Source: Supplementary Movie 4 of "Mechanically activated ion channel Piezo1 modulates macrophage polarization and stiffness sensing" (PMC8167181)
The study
The authors use mouse bone marrow-derived macrophages to ask how the stiffness of the surroundings and soluble signals act on these cells, and what part Piezo1, a mechanically activated cation channel, and calcium play.

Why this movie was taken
It compares cells cultured overnight on fibronectin-coated polyacrylamide gels of 1, 20, 40 and 280 kPa (columns, left to right). Top row: after adding Ringer solution alone (Unstim.). Bottom row: after then adding Ringer with the inflammatory stimuli IFNγ/LPS (100 ng/mL in the matching figure). The cells express Salsa6f, tdTomato fused to the calcium sensor GCaMP6f. Colour shows green-channel (G) intensity, dark purple low to yellow high; GCaMP6f is brighter when cytosolic calcium rises. Confocal, maximum projection of 3 z-positions. Asterisks were added by the authors at places they scored as calcium events; a still at the end colours them by number of events (blue 1, green 2, yellow 3+). Clock in seconds, starting at 0; frame interval not given. Scale bar 50 µm.

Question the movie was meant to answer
Does calcium activity in macrophages differ with gel stiffness, and does it differ with and without IFNγ/LPS?

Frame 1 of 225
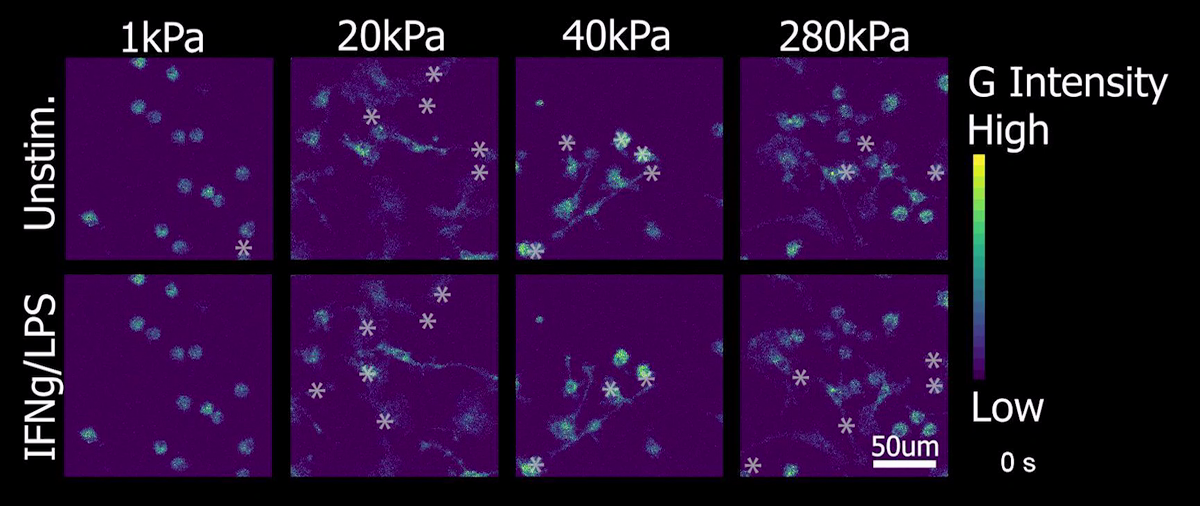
These macrophages grip fibronectin through integrins and pull on the gel with actomyosin. A stiff gel resists, so traction rises and cells can spread. Piezo1 opens under membrane tension and admits calcium, which pumps and stores normally clear within seconds to tens of seconds. In fibroblasts and neurons on similar gels, overall membrane tension did not follow stiffness (PMC9887938), whereas Piezo1 flickers in other cells cluster near force-producing adhesions (PMC6685976), so local tension is the likelier link. The experiment asks whether stiffness alone makes calcium transients more frequent, and whether IFNγ/LPS, acting through their own receptors, alters them.

At time zero the cells have already adapted to their gels overnight. On 1 kPa they remain small, round and separate, consistent with weak traction. On 20 and 40 kPa some have spread or sent out long, thin processes, while 280 kPa holds both round and spread cells. On the three stiffer gels the same cells are recognisable in both rows, with different detail, so each field serves largely as its own before-and-after control. The two 1 kPa panels instead match down to their noise, so they are probably one recording shown twice.

Most cells show low to moderate GCaMP6f signal, probably resting calcium; a few on 40 kPa are brighter, but one frame cannot separate a transient from high sensor expression or a thicker cell body. Thin, spread regions look dim partly because they hold less sensor. The asterisks, sparse on 1 kPa, are the authors' scoring, not yet events seen here.

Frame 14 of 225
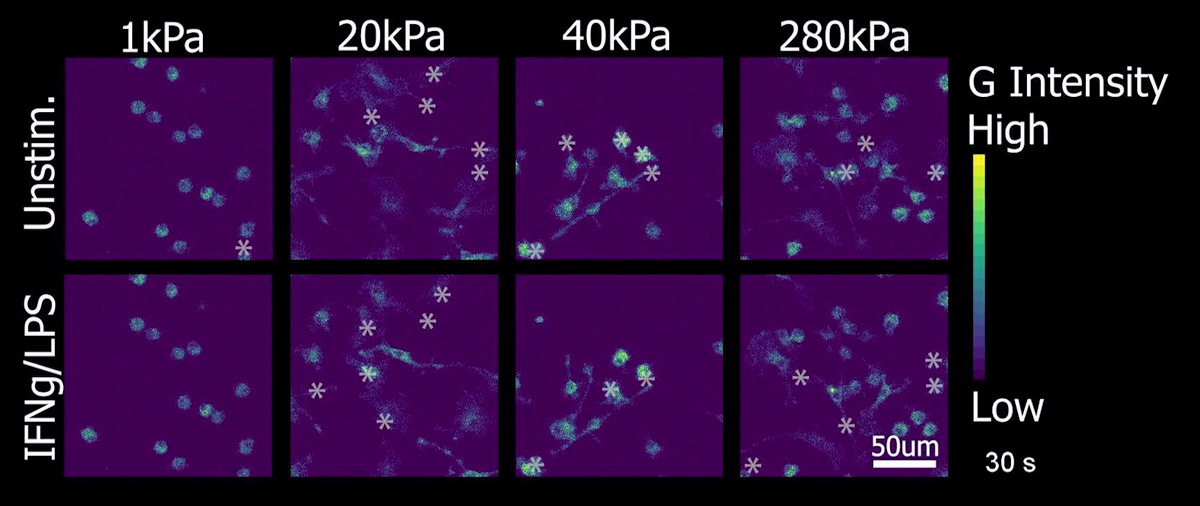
One macrophage on unstimulated 20 kPa fires the first local calcium transient, at the thin outer end of a spread cell. The spot beside an asterisk begins to brighten at about 12-15 s, is strongest at 18-21 s and is back at baseline by 27 s, without a rise across the rest of the cell. A thin end holds little cytoplasm, so a few open channels could raise its calcium, and buffers and pumps would keep it local. Piezo1 opening at an adhesion is plausible; local store release would look the same.

No cell shows a whole-cell rise and fall in these 30 seconds. The brighter cells on 40 kPa hold nearly steady, which argues against a brief transient and favours more sensor or a thicker cell body, though sustained high calcium is still possible without the tdTomato reference. Tension from spreading on stiffer gels therefore does not keep Piezo1 open enough to raise calcium visibly across whole cells; openings, if they occur, are occasional and local.

The stimulated cells show no synchronous surge either, but the movie does not say how long after IFNγ/LPS addition this clock starts. Cell shapes barely change, as expected over half a minute.

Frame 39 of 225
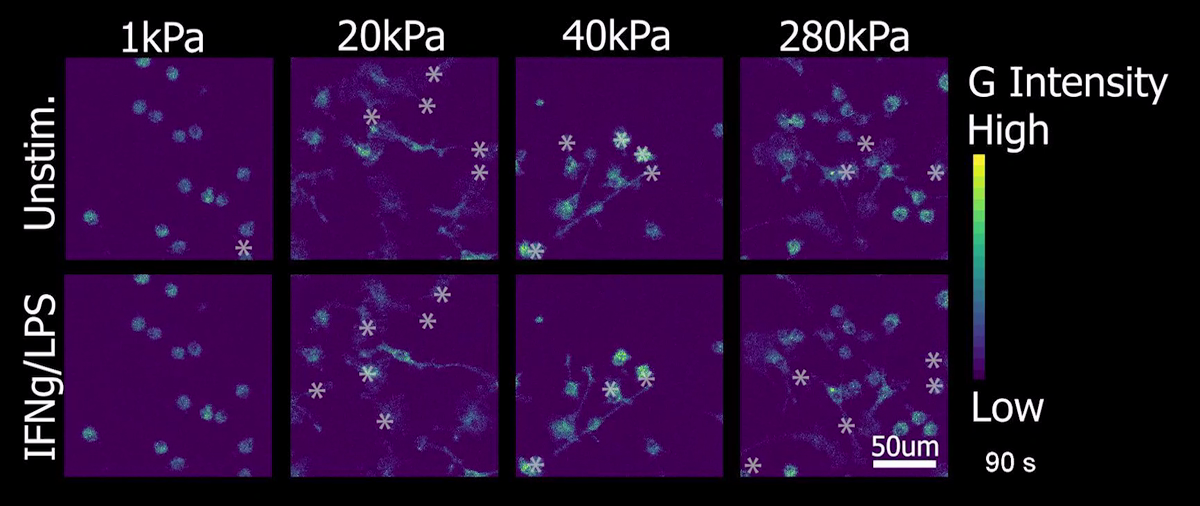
A macrophage on unstimulated 280 kPa now fires a calcium transient: the cell at an asterisk near the middle of the field begins to brighten at 33 s, is brightest at 39-42 s and is back to its starting level by about 54-57 s. GCaMP6f rises over much of its body while the compact bright spot beside it does not follow, so this is one cell's signal, not a brightening of the field. Piezo1 entry, with or without store release, could cause it; green signal alone cannot say which.

On unstimulated 20 kPa, the thin end that fired near 18 s brightens again, more weakly, at about 78-87 s, so this small site recovers and refires within a minute. A thin process near the lower edge also brightens at 36-39 s and is dim again by 48 s. It has no asterisk, and slight movement could explain it.

The rounded cells on 1 kPa stay quiet and the bright 40 kPa cells hold steady, further evidence against short transients there. With IFNγ/LPS, no strong rise appears. Two small active sites on stiff gels are suggestive but too few to separate stiffness from chance.

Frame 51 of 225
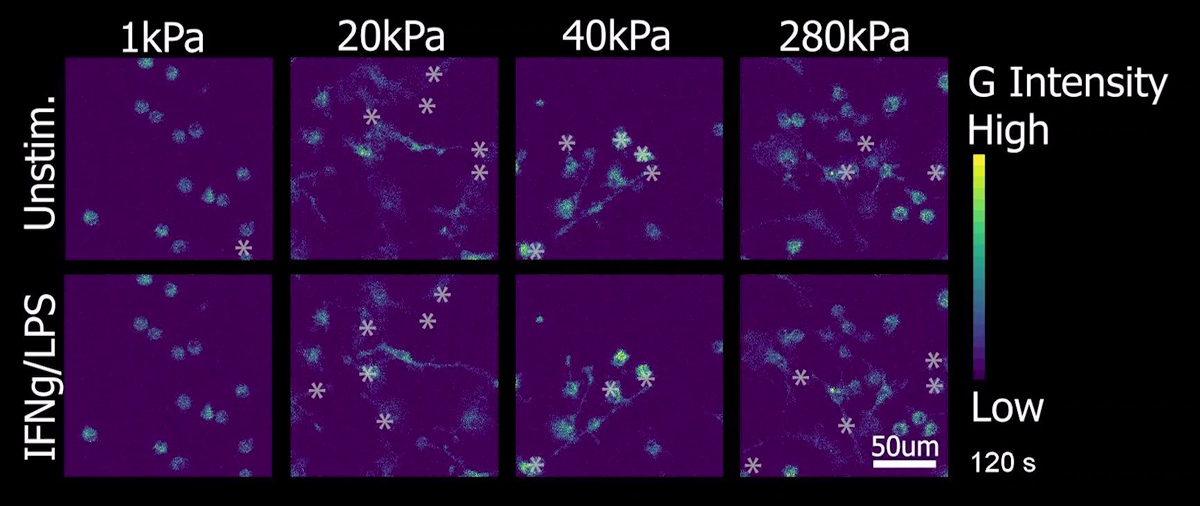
Thin, spread macrophages on 20 kPa now fire local calcium transients with and without the stimuli. Without stimulation, the asterisked outer end that fired before brightens again from 96 s, peaks at 102 s and is back by about 108-111 s. Its third rise in under two minutes marks it as a repeatedly active site. With IFNγ/LPS, a thin cell at the field's edge brightens from about 105 s, peaks at 111-114 s at roughly half again its resting signal, and is almost recovered by 120 s.

Both sites lie in thin cytoplasm, where modest entry raises calcium steeply and pumps clear it quickly. Repeated Piezo1 opening near adhesions would fit, and so would local store release. On the unstimulated gel, a spot in a thin cell near the lower edge also brightens at 96-99 s and then fades. It has no asterisk, and a small fold or ruffle thickening that spot would look much the same.

The round cells on 1 kPa remain flat and 40 kPa cells stay within their earlier flicker. One active site per row on 20 kPa shows no difference between the rows.

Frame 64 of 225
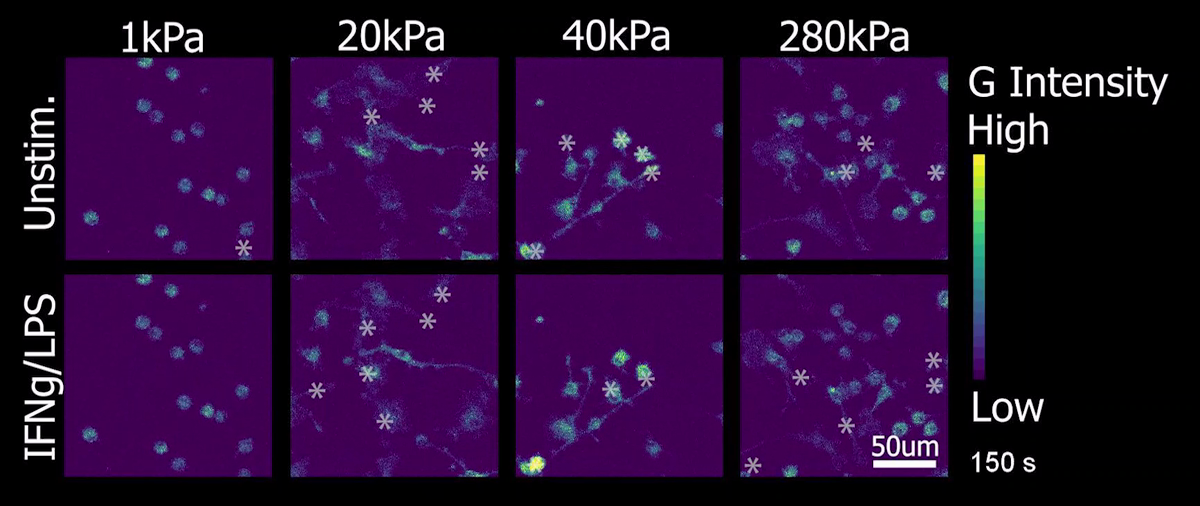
Two macrophages on 40 kPa now produce the first strong, whole-cell calcium transients, both at asterisked positions. In the unstimulated field, the uppermost bright cell rises by 132 s, is brightest at 135-138 s, still high at 141 s and much of the way back by 144 s. Under IFNγ/LPS, the cell at the field's lower corner begins rising at 141-144 s and is at its height by 147-150 s.

GCaMP6f brightens through the whole cell body in each, so calcium spreads through the cytosol rather than staying at one site as in the thin 20 kPa cells. Brief Piezo1 opening could start this, perhaps amplified by store release, with pumps then clearing it; green signal alone cannot identify the source. Neighbours stay flat, which favours a trigger within each cell over a shared signal.

The steadiness of the bright 40 kPa cells held only for the earlier period: a high baseline does not exclude transients. On 20 kPa with IFNγ/LPS, the thin edge cell that fired near 111 s brightens again, more weakly, at about 132-138 s. The 1 kPa cells stay quiet, but one strong event per row cannot show an IFNγ/LPS effect.

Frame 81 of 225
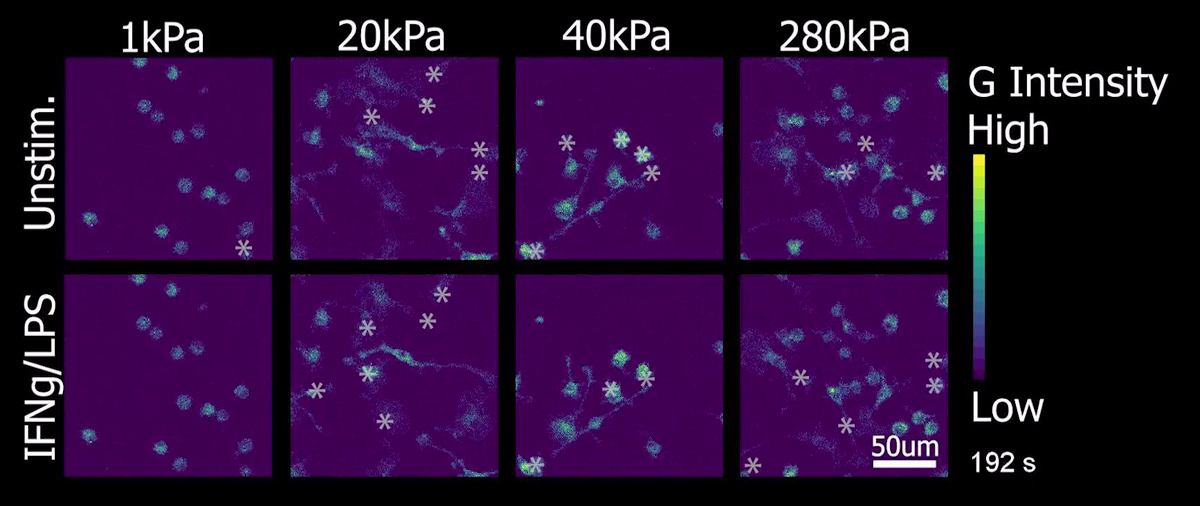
Macrophages on 40 kPa keep firing separate, short calcium transients, now in a process tip as well as in whole cells. Without stimulation, the end of one long process lights up from 150 s, is strongest at 156-159 s and is dim again by 168-171 s. The rise reaches back roughly 20 µm and fades out along the process, which stays near baseline farther in. Calcium therefore probably entered or was released at the tip and was buffered and pumped out before it could spread far. Adhesion and traction may concentrate at such tips, making Piezo1 opening plausible there, but the movie shows neither force nor channel.

With IFNγ/LPS, the corner cell has largely recovered by 159-162 s; a second, asterisked cell then flares across its body at 162-168 s and is nearly back by 174 s. Its neighbours do not follow, which again favours cell-by-cell triggering.

Thin cells on 20 kPa are active too. Without stimulation, a thin region beside an asterisk at the field's edge rises by about half at 171-180 s. With IFNγ/LPS, a broad, flat cell brightens at 150-156 s, and one process end brightens from about 180-183 s and is still high at 192 s. The 1 kPa cells stay quiet and 280 kPa shows nothing strong, so activity so far does not simply rise with stiffness. Two strong events per row on 40 kPa show no IFNγ/LPS difference.

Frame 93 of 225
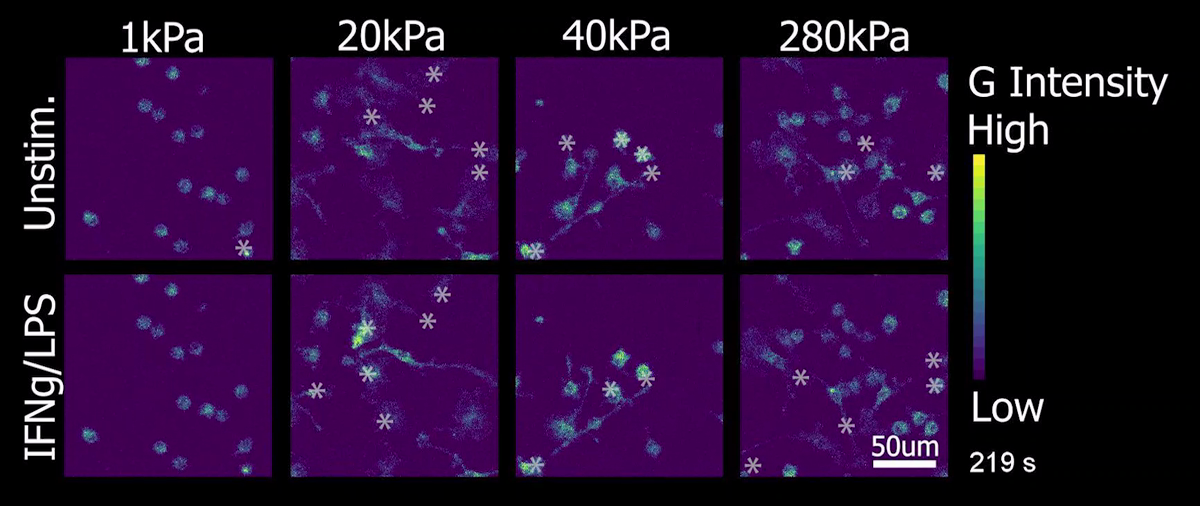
A thin, spread macrophage on 20 kPa under IFNγ/LPS starts the strongest calcium transient yet seen off 40 kPa. Its asterisked region is dim at 210 s, rises from 213 s and is much brighter and broader at 219 s. The signal is strongest at the end nearest the elongated cell, so calcium probably enters or is released there and spreads inward. Such a steep rise in a previously dim region is hard to explain by slight thickening. Local Piezo1 opening, perhaps amplified by stores, would fit, but green signal cannot separate them.

The elongated neighbour does not fire with it, although its own tip had brightened briefly near 198 s, again favouring local triggers. Without stimulation, the repeatedly active thin end on 20 kPa fires once more, peaking at about 195 s. The IFNγ/LPS process end that brightened near 183 s stays high.

On 1 kPa, a small patch within the cell at the asterisk brightens from about 207 s, a first, weak candidate on the soft gel, so softness may not abolish activity. The matching spot in the lower panel is the same cell in a repeated recording. At the edge of the stimulated 280 kPa field, one cell brightens modestly to 219 s. One strong event does not show that IFNγ/LPS raises activity.

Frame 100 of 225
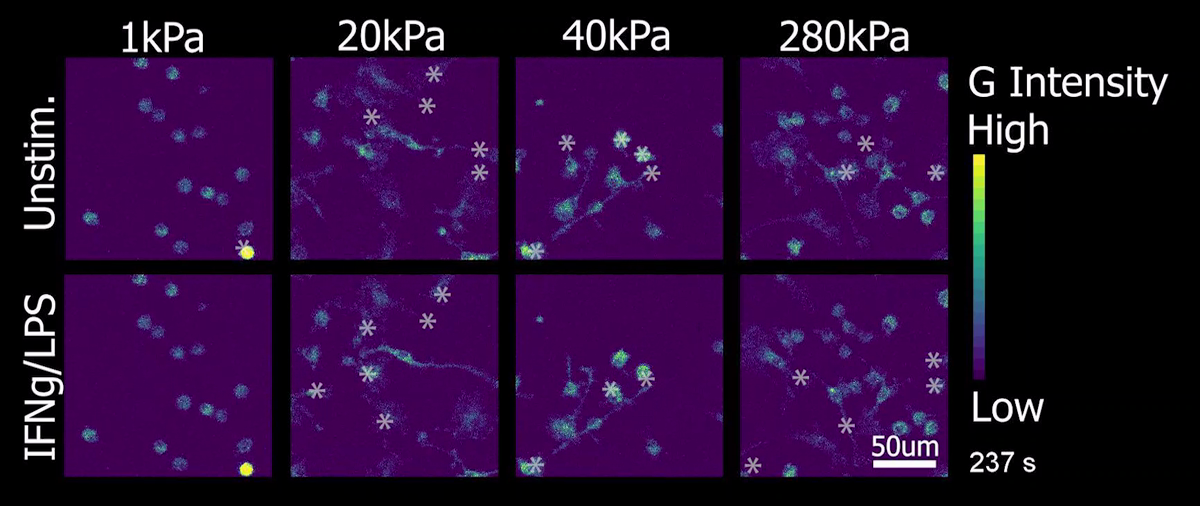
Two calcium behaviours now contrast: a self-limiting transient on 20 kPa and a far stronger, longer signal on 1 kPa. Under IFNγ/LPS, the thin 20 kPa macrophage holds near its peak to 222 s, fades by 225 s and is close to baseline by 231-234 s. Pumps and store uptake would clear calcium at this speed. The last signal remains at the end where it was strongest, consistent with calcium entering or being released there.

On 1 kPa, the earlier weak patch becomes extreme. After about 15 s confined to that spot, the small, round cell at the lower edge brightens throughout from 222 s, reaches the top of the scale by about 228 s, and has not declined by 237 s. A local rise that then spreads cell-wide suggests a threshold being crossed, perhaps store release recruited by local entry. Its close neighbour stays flat, so a focus shift of the whole field is unlikely, although a leaky or dying cell remains possible. So softness may not prevent calcium signals.

The lower 1 kPa panel shows this same event in the same recording, so it says nothing about IFNγ/LPS. On unstimulated 280 kPa, a cell at the field's edge fires a smaller transient at 222-231 s, brightest at 225-228 s.

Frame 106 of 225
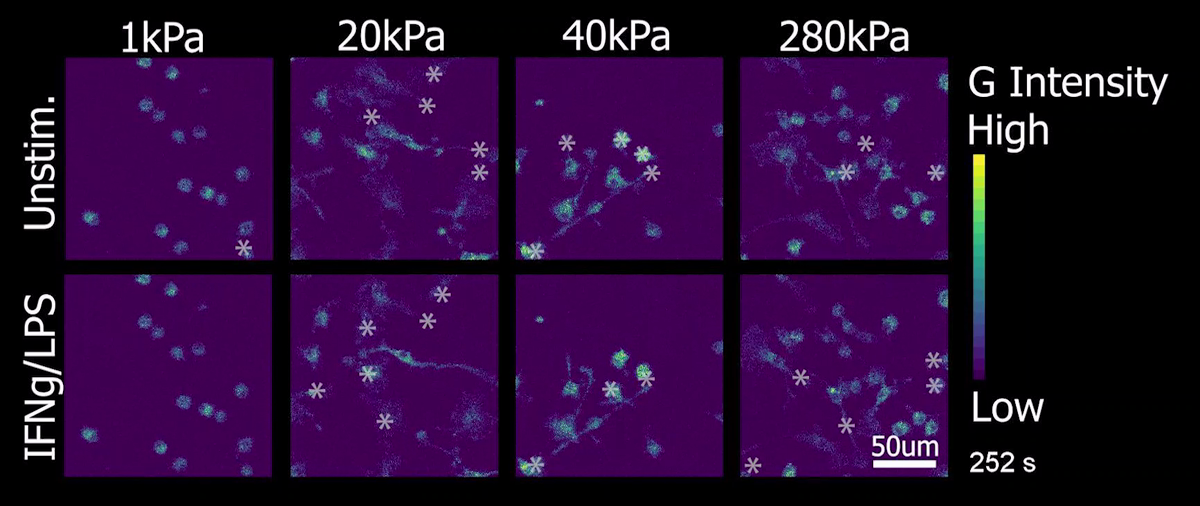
The 1 kPa macrophage ends its large calcium rise and recovers, so softness does not prevent a strong transient in a round cell. GCaMP6f stays at the top of the scale to 240 s, starts to fall at 243 s, is roughly halfway down by 246 s and is close to baseline by 249-252 s. The cell remains visible as a dim, round body. Its recovery makes a dying cell unlikely, and its steady neighbour makes a focus change unlikely. Pumps and store uptake probably cleared the calcium once the source closed. The plateau, longer than the brief flashes on 40 kPa, suggests prolonged entry or release, although saturation hides its true shape; Piezo1 is not singled out.

The fall in the lower 1 kPa panel is the same event in the same recording, so the pair says nothing about IFNγ/LPS on soft gel. On 20 kPa with IFNγ/LPS, the process end that brightened near 183 s is still above baseline a minute later, so a small site can also hold calcium high for long. Other cells on the stiffer gels show no new strong transient, and one event on soft gel leaves relative frequency unresolved.

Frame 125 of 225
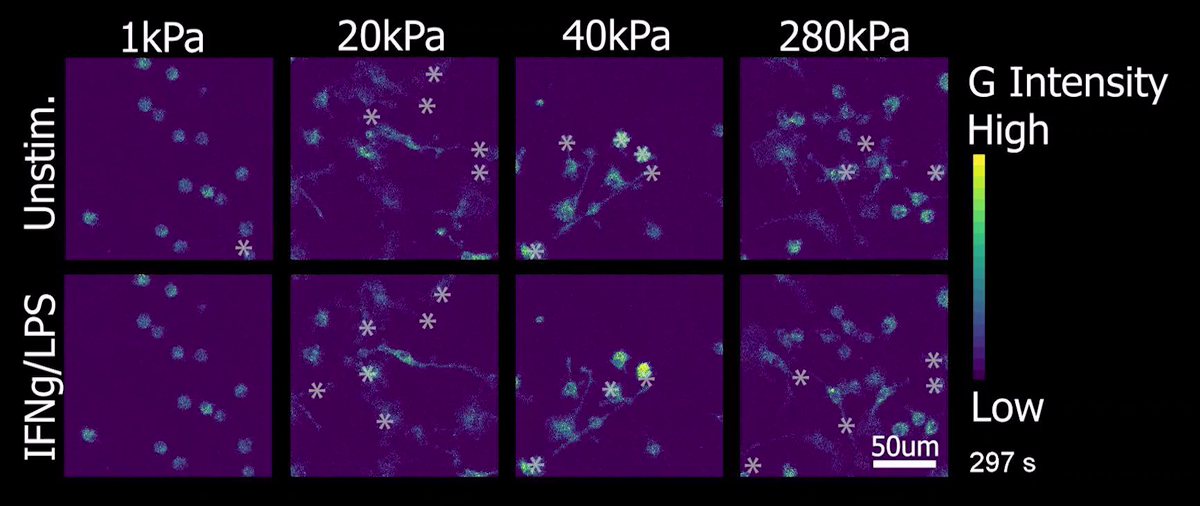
Single macrophages on 40 kPa are now firing calcium transients repeatedly. In the unstimulated field, the uppermost bright cell, which fired near 138 s, rises again by 264 s, peaks around 270-273 s and fades back towards baseline by 288-297 s. This transient is slower than its first, suggesting longer entry or release, or slower clearance. Under IFNγ/LPS, a different asterisked cell is bright by 264 s, most strongly in its upper part, dips by about 276 s, then flares again by 297 s without having fully recovered.

Such repeats mean that the trigger and the calcium source recover within tens of seconds. Recurrent Piezo1 opening as traction fluctuates could do this, but so could cycles of store release and refilling.

Activity is not confined to 40 kPa. With IFNγ/LPS, a thin cell at the edge of the 280 kPa field rises from 252 s, about doubles by 258 s and recovers by 267 s, while the neighbouring edge cell brightens weakly at the same time. On 20 kPa a thin cell end brightens near 279 s, and the process end that has been high since about 183 s finally returns to baseline by 276-282 s. Most other cells stay flat, and 1 kPa is quiet. The near-synchronous pair on 280 kPa leaves room for overlapping processes or a local shared signal.

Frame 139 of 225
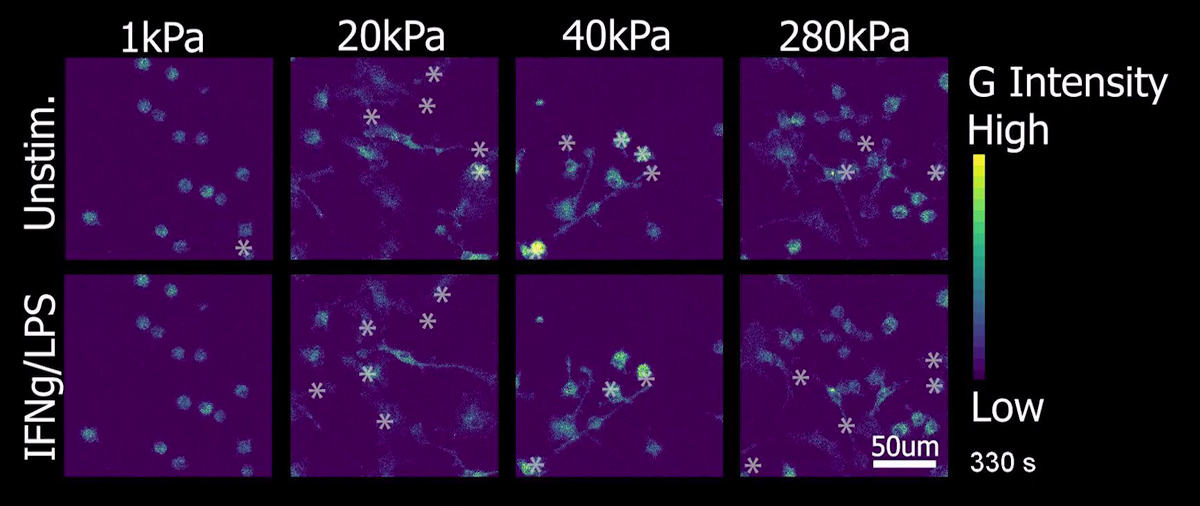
A 40 kPa macrophage without stimulation now starts a strong, prolonged calcium transient. The corner cell is near baseline at 312 s, rises by 318 s and reaches the top of the scale by 324 s, and is only slightly lower at 330 s, so entry or release is still nearly keeping pace with clearance. The cell at this position also fired under IFNγ/LPS near 150 s, so it can fire without the stimuli.

On unstimulated 20 kPa, a thin, spread cell that was barely visible brightens at its asterisk from 324 to 330 s, to about twice its earlier signal. The rise is strongest at one end and weaker across the rest of the sheet, suggesting local entry or release with calcium spreading from there. It is the broadest event in that field so far; a smaller one, in a thin cell at another edge, peaked at 306-309 s. Piezo1 opening under tension could start these events, but stores remain an alternative.

Under IFNγ/LPS, the repeatedly firing 40 kPa cell peaks again near 303 s, then declines gradually. At the corner of the 280 kPa field, a cell fragment or process brightens briefly, peaking at 303 s. The 1 kPa cells stay quiet. Unstimulated cells clearly need no IFNγ/LPS to signal.

